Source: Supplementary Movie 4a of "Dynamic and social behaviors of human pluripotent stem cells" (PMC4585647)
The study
The authors use non-invasive time-lapse imaging and cell-tracking software to measure how single human pluripotent stem cells behave in culture, and ask whether behaviour can be used to predict a cell's fate.

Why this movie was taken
It is one of the recordings of human embryonic stem cells (hESCs; H1 and H9 were used, but the line here is not stated) seeded as single cells at low density, 1,500 cells/cm2. Colonies were dissociated with Accutase plus Rock inhibitor, plated on matrigel with thiazovivin for 30 min, then moved to plain mTeSR1 growth medium, changed every 24 h. The movie is a single field in greyscale transmitted light (phase-contrast appearance). Cells in these density experiments were labelled with the dye CDy1, but no fluorescence is evident in the two frames seen. Imaging was in a Nikon Biostation at 37 °C, 5% CO2; the methods give one image every 10 min for 96 h. There are 412 frames, about 69 h if that interval holds here. No clock or scale bar is visible.

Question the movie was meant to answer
How do individual hESCs plated sparsely behave over the days after plating, and what becomes of them?

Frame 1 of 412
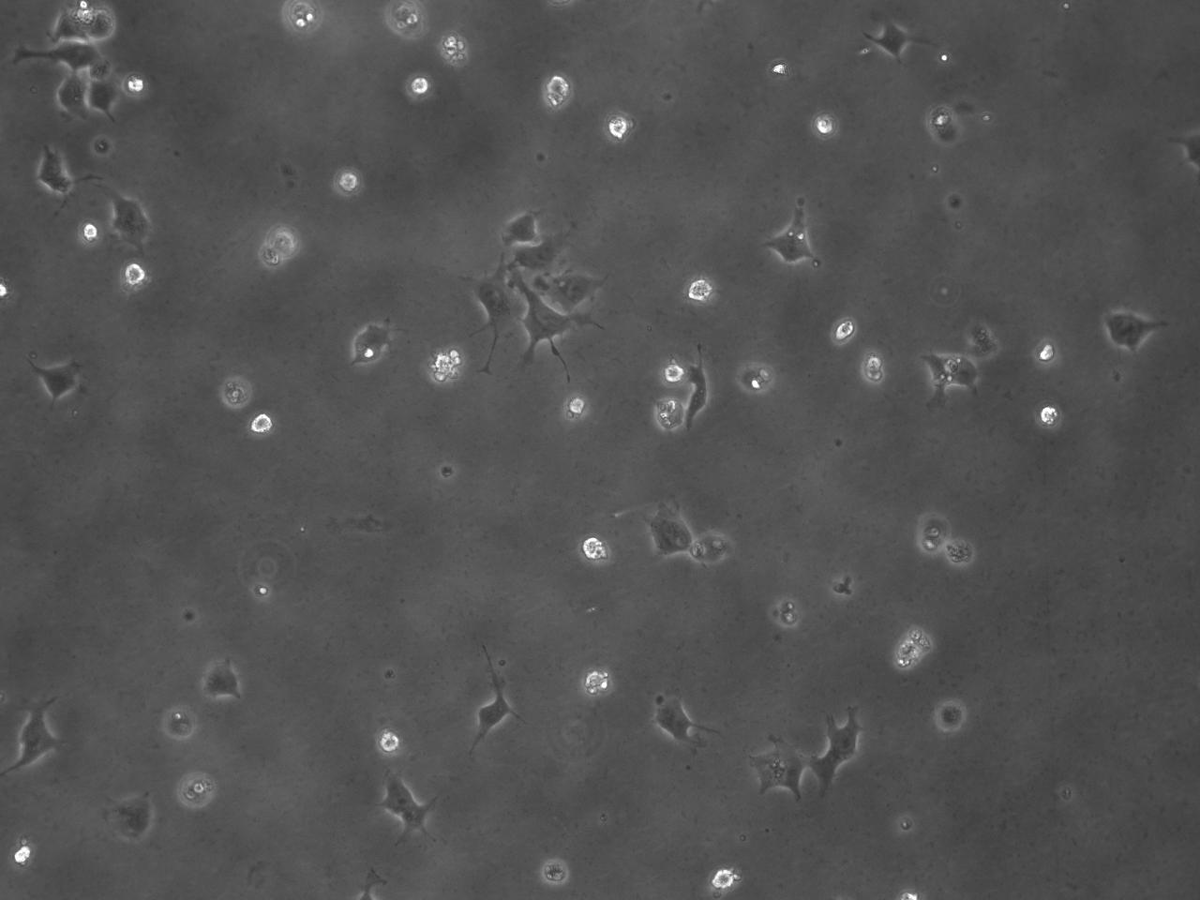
These are human embryonic stem cells, which normally live as tightly packed epithelial colonies, held together by E-cadherin and anchored through integrins to laminin-rich matrix. Other work shows that separating them releases Rho/ROCK-driven actomyosin contraction, and many isolated cells bleb and die. Thiazovivin, a ROCK inhibitor, blunts that contraction long enough for cells to grip the matrigel. Here it has been withdrawn, so the movie probes which sparse cells stay attached, move, meet neighbours, divide or die.

The population is already split. Roughly half the cells have attached and flattened, appearing thin and phase-dark with pointed corners and long, tapering processes. That shape suggests strong adhesion with weak rear retraction, probably a lingering effect of ROCK inhibition. The rest are round and refractile, many with granular or lobed surfaces that fit blebbing or dying cells better than smooth mitotic ones, though some may simply not have spread yet; a single frame cannot separate these.

Most cells stand alone, but a few touch in pairs, and a loose group of about five spread cells lies near the centre of the field, with another at the upper-left edge. These could seed colonies, but whether they arose by incomplete dissociation, chance landing or migration is not yet known.

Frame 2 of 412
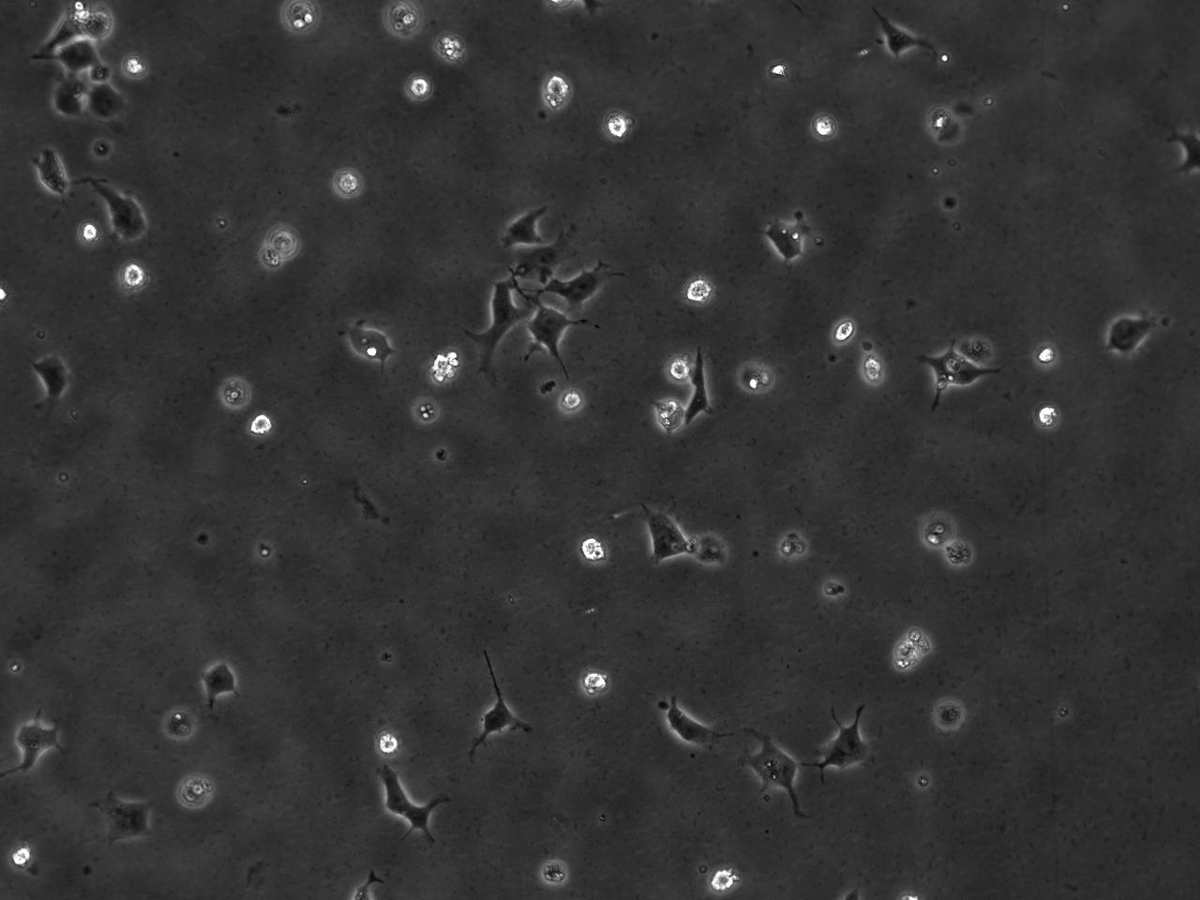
The attached cells are rebuilding their protrusions much faster than they travel. Over one interval, nominally 10 minutes, the isolated cell to the right of the central group loses its long upper process and becomes compact, and the cell near the right edge also draws in its extension. The lower-right pair changes from broad contact to a thin bridge as both cells reshape. This fits Rac/Arp2/3-driven extension competing with actomyosin retraction, which probably strengthens as the ROCK inhibitor washes out, though the movie shows no molecules.

The central group stays together but its members reshape, leaving clearer gaps between bodies still linked by fine processes. They touch without yet forming a compact epithelium. Sharper focus accounts for some of the newly crisp edges.

Most round cells keep their place and granular or lobed form. None clearly spreads or divides, but one interval is too short to separate dying cells from slow attachers.

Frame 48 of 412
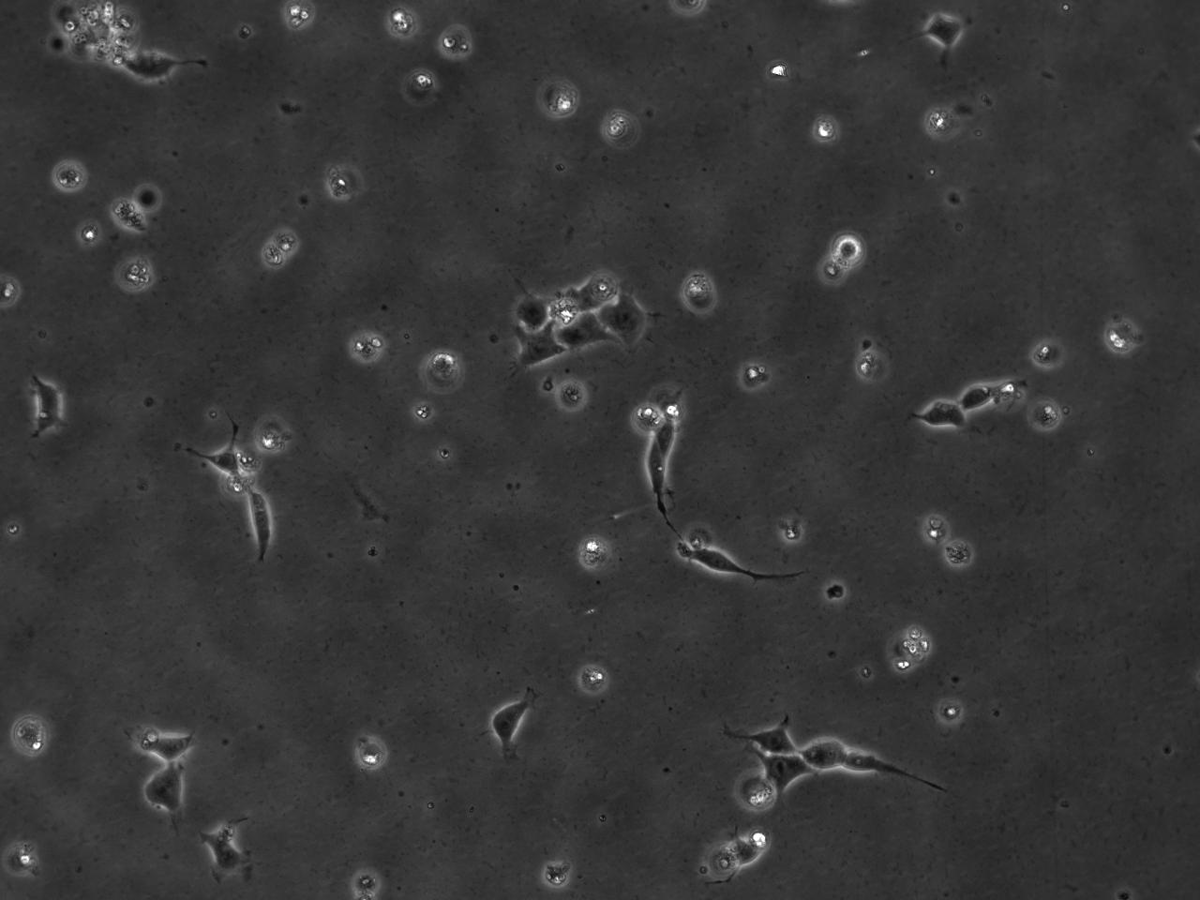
The survivors are dividing as well as gathering into groups, while others drop out. Over nominally 7-8 hours at least six cells round into smooth, haloed spheres, pinch in two and re-spread: two in the central group within the first two hours, one in the lower-right trio, and three isolated cells (the spindle cell below the central group, the cell that travels far up the left side, and the cell on the right). Groups therefore gain members by division as well as by meeting, as the lower-right cells do when they join into a chain. The central group throws out long processes, then packs into touching, polygonal cells, suggesting that cadherin contacts are gaining over individual spreading.

Attachment does not guarantee survival. The top member of the central group breaks into bright lobes within the first hour, as do the spread cell left of that group, the pair below the upper-left group and, first of all, the cell near the right edge; all fit apoptosis. Much of the upper-left group also becomes granular.

Most round cells stay put and dim without spreading, so most are probably dead. One granular body at lower left nevertheless spreads after about four hours and crawls, so a few were slow attachers.

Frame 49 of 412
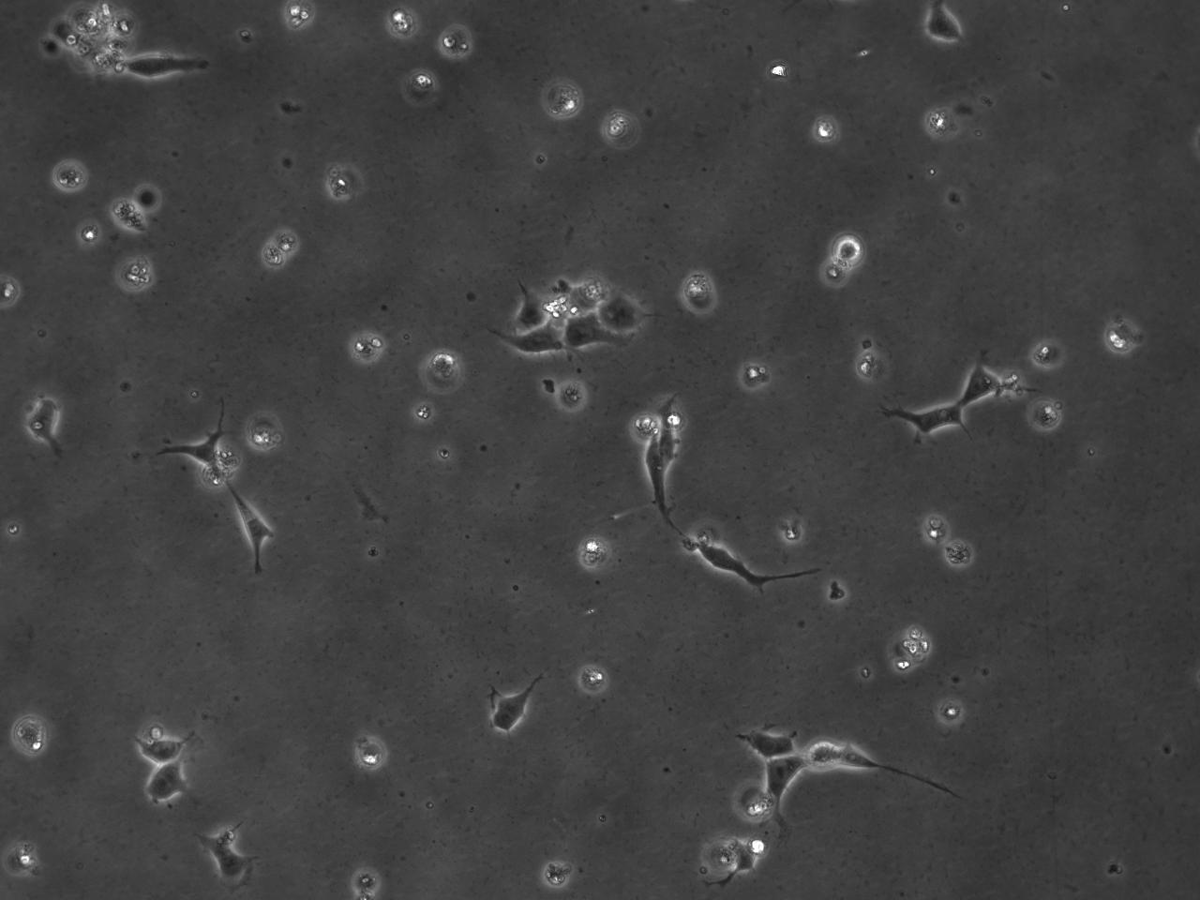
The cohesion of these young groups is still reversible: over nominally 10 minutes, cells keep their contacts while pulling and re-spreading. In the central cluster, the lower-left member stretches from a polygon into a spindle with a long outward process, and its upper-left neighbour narrows. Frame 48's packing was therefore probably a passing state, with immature cadherin junctions still competing against traction on the matrix. The granular body lodged among them now shows separate bright lobes, fitting continued apoptotic fragmentation within a surviving group.

On the right, the two daughters born less than an hour earlier flatten and send processes apart while staying joined, which is post-mitotic re-spreading. The new daughters at left likewise extend in opposite directions from the granular bodies between them. The upper-right cell stays a smooth, haloed sphere, fitting a cell held in mitosis with its adhesions loosened but not yet cleaved.

Other isolated cells change shape faster than they travel: the lone cell below centre broadens and remakes its forward processes. Most round, granular cells do not move or spread, supporting the view that they are dead.

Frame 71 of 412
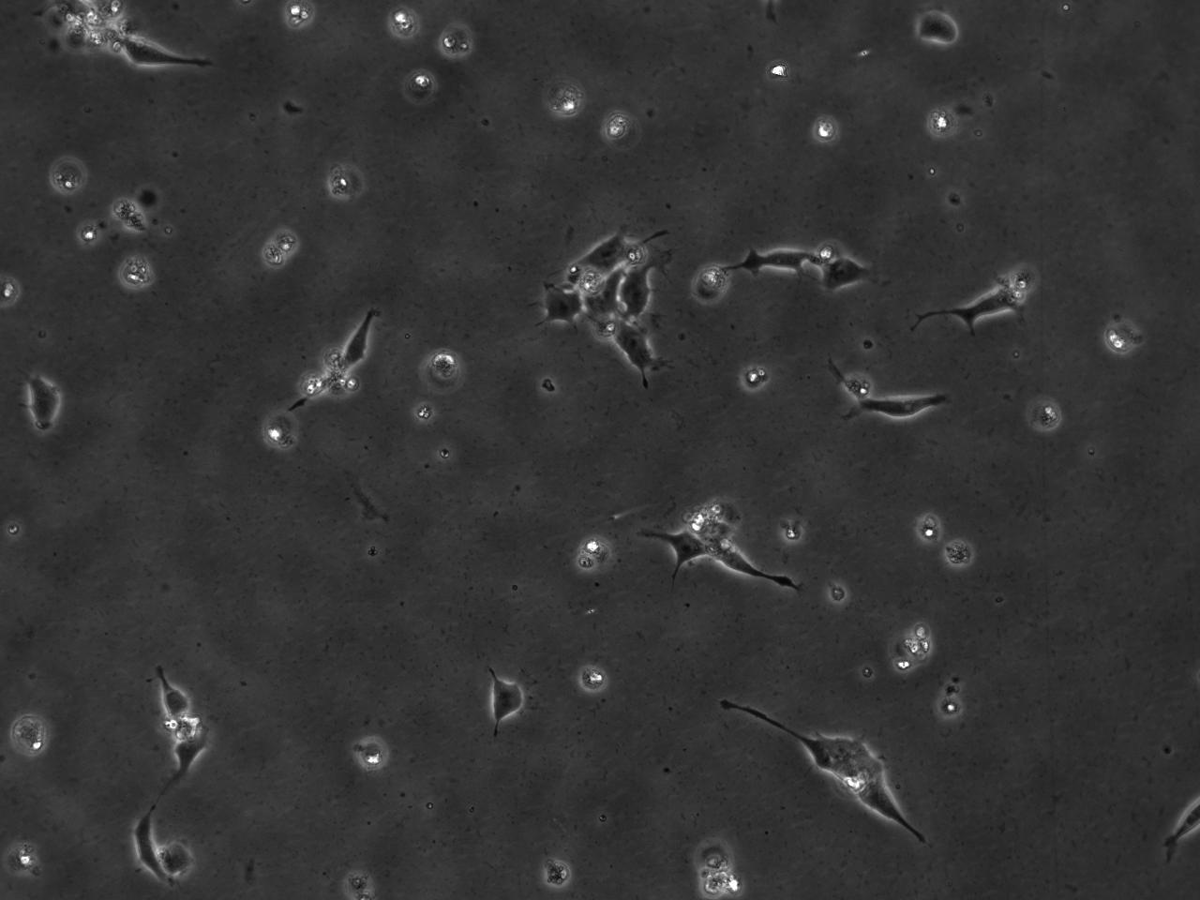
Division and migration are now building chains together. Over nominally 3-4 hours the smooth sphere at upper right pinches into two rounded halves that flatten within about 20 minutes as sisters, with a granular body between them: a division. At lower left the lower cell of the pair rounds and divides in the same way about an hour in, and the lower of the two sisters at left breaks away, travels several body lengths and joins them, so a chain forms from both sources. Below the central group, two cells linked by thin processes draw close, dragging granular bodies with them, probably dying cells or debris stuck to their surfaces.

Contact secures neither adhesion nor survival. The right-hand sisters separate, and about three hours in one member of the lower-left chain bursts into bright lobes between neighbours that stay attached, fitting apoptosis. The lower-right group contracts into a compact mass, then stretches out again while staying joined, and the central group also remains loose. Immature cadherin junctions probably hold some contacts while actomyosin and matrix traction keep remodelling them.

Most granular round bodies still stay put, while the spread cell at the bottom edge leaves only granular bodies, suggesting death or departure.

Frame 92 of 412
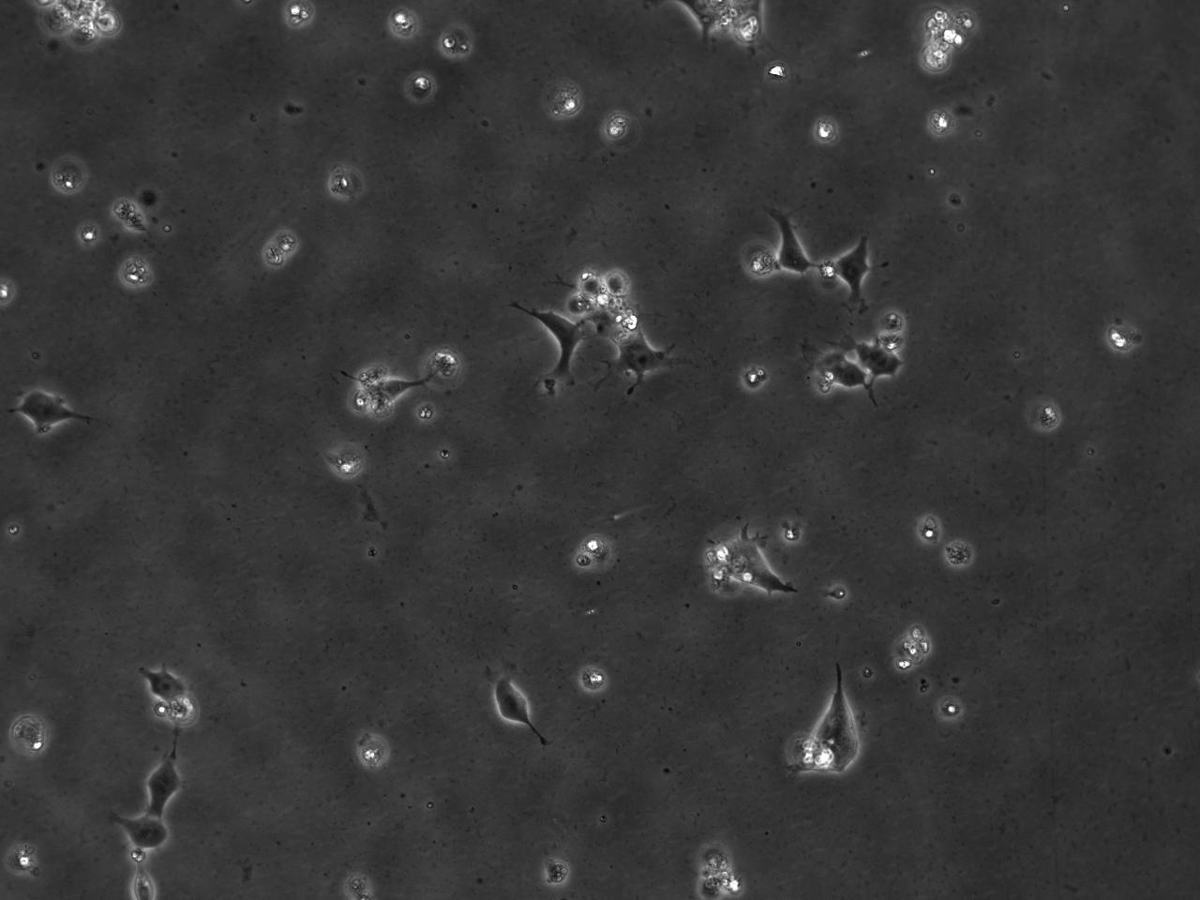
Death and division now run side by side within the central group. Over nominally 3-4 hours one member rounds and splits into two rounded bodies, and both break into bright lobes within about an hour, fitting death during or just after division. Near the end the top member holds as a smooth sphere for about 30 minutes and has now just pinched in two, so part of the bright heap beside the spread cells is a dividing cell rather than debris. Other time-lapse work on hESCs found that the daughters of the first division after plating often both die (PMC4110749), so division alone need not enlarge a group.

The last spread cell of the upper-left group and a lobed cell at the upper right both contract into bright bodies late and quickly, within about 30 minutes.

Elsewhere, the cell on the far right reaches its lower neighbour by long processes, and the two contract into a compact cluster, probably as actomyosin pulls on new adhesions.

Rounding can be reversible: the spindle cell left of the central group balls up among its granular bodies, then re-extends. At lower left, a rounded cell spreads beside its neighbour and lengthens the chain, so it was not dead debris.

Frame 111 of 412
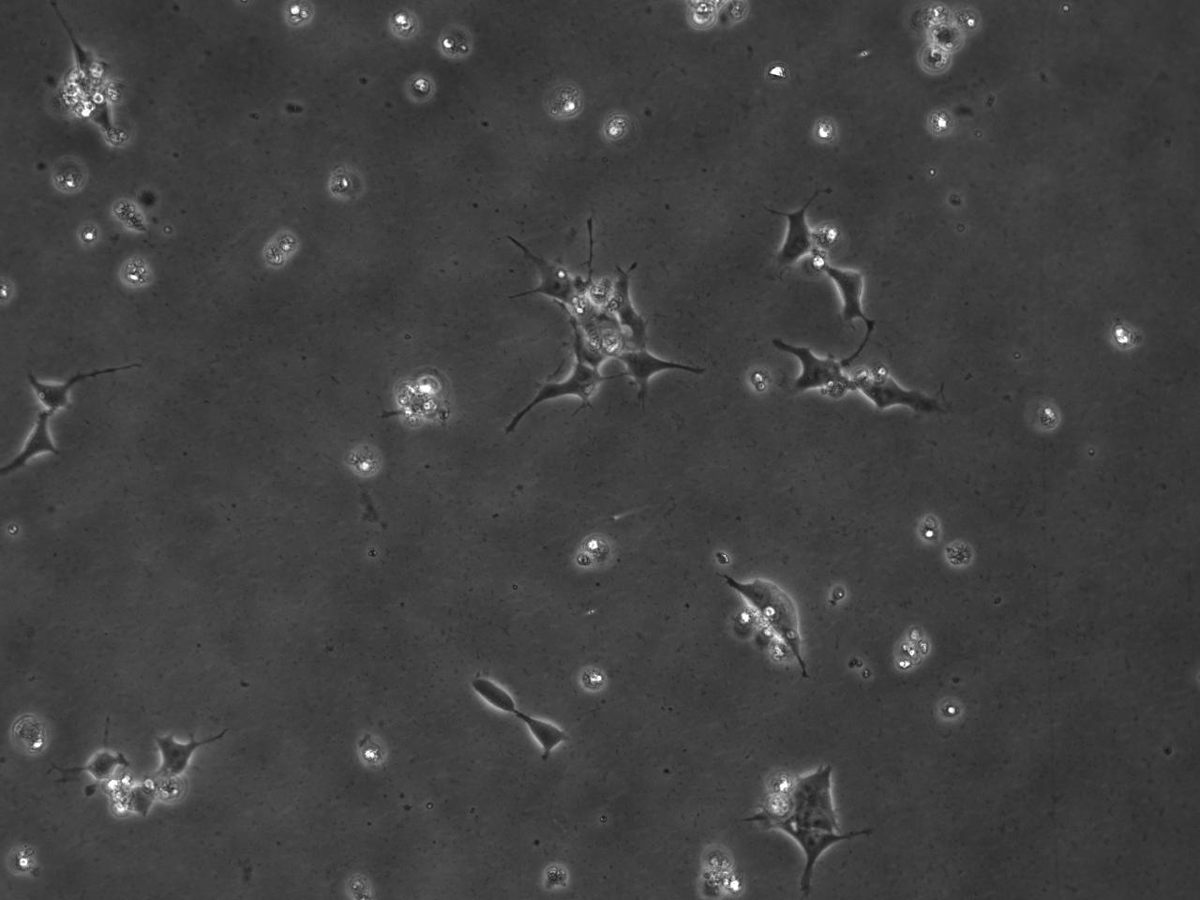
Survivors are proliferating both alone and inside the central group, so division does not require a colony. The lone cell below centre crawls and reshapes, then becomes a smooth, refractile sphere. Within nominally 40 minutes of rounding it is two spindle-shaped daughters joined by a thin bridge, fitting mitosis with abscission still incomplete. The cell at the left edge likewise rounds, then yields two small cells that spread while touching. Mitotic rounding probably combines adhesion loss with cortical actomyosin tension; daughters then re-adhere, giving sister contacts without migration.

In the central group, the pair of smooth bodies at the top flattens within about 20 minutes into two spread daughters, and a second member, at the lower right, rounds for about 30 minutes and divides late in the interval. The group therefore replaces some of its losses, with bright apoptotic-looking bodies still lodged among its cells. A spread cell also re-emerges from the upper-left debris, so that contraction was not clearly death.

Migration still builds groups: the two right-hand pairs link through a long process, and the lower-left chain folds into a cluster. The cell left of centre has balled up again, its fate unclear.

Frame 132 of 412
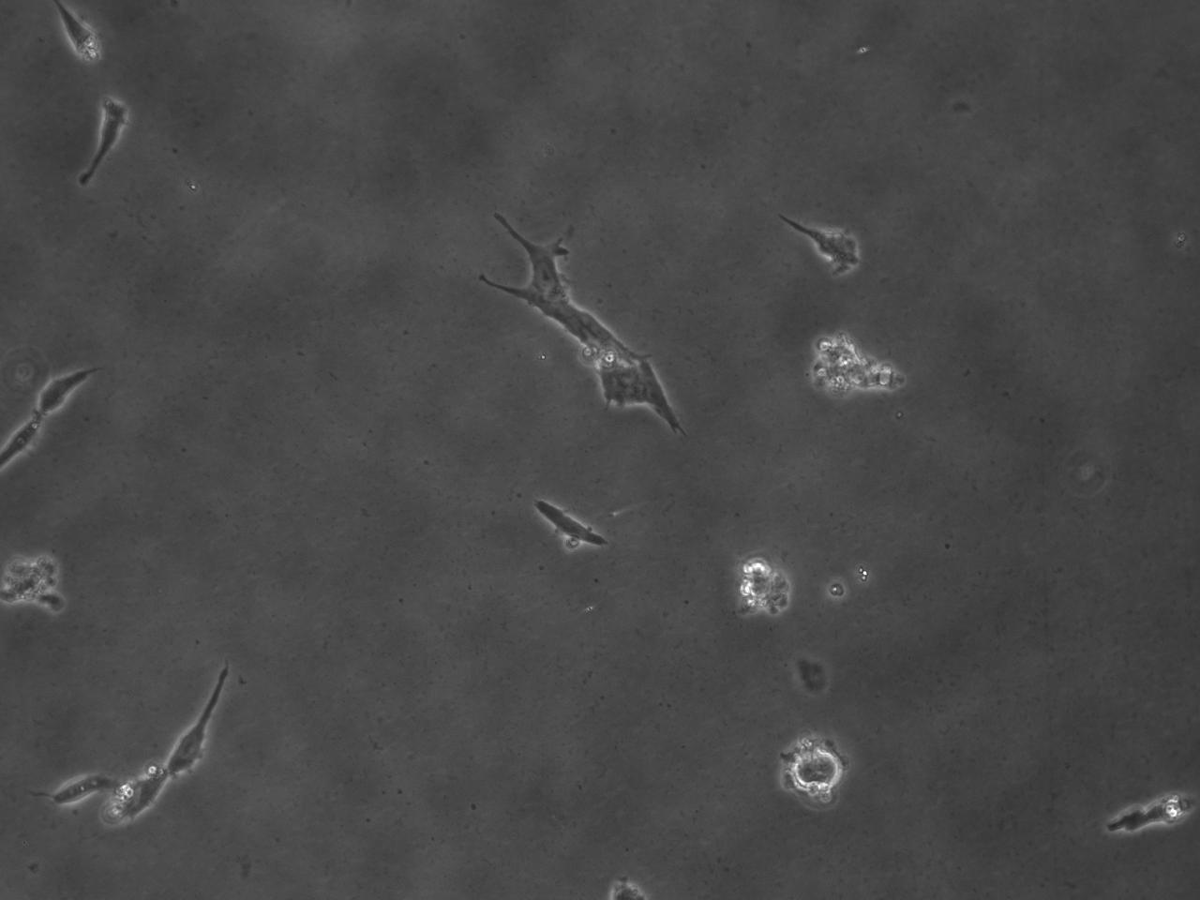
The culture has just been cleared of its unattached fraction, almost certainly by the scheduled medium change, since nearly all the stationary round bodies vanish between two successive frames at nominally 22 hours. They had not anchored firmly to the matrix, supporting the view that most were dead. The balled-up cell left of centre goes too, so it was dead or weakly attached. Removing the upper-left debris exposes two spread cells, confirming survivors there.

Before this, the daughters below centre separate within about 40 minutes and crawl apart, one toward the central group, the other to the bottom edge. Sister contact therefore need not found a colony. The central group draws into a tighter, elongated band, probably through strengthening cadherin contacts.

The lower end of the right-hand chain contracts into a lobed mass 20-30 minutes before the clearance, so disturbance cannot be its whole cause. The long cell right of centre collapses across the clearance, and the lower-right group, already contracting, rounds up. Fluid shear or cooling may have driven or deepened actomyosin contraction in these, but apoptosis is possible; re-spreading would distinguish them.

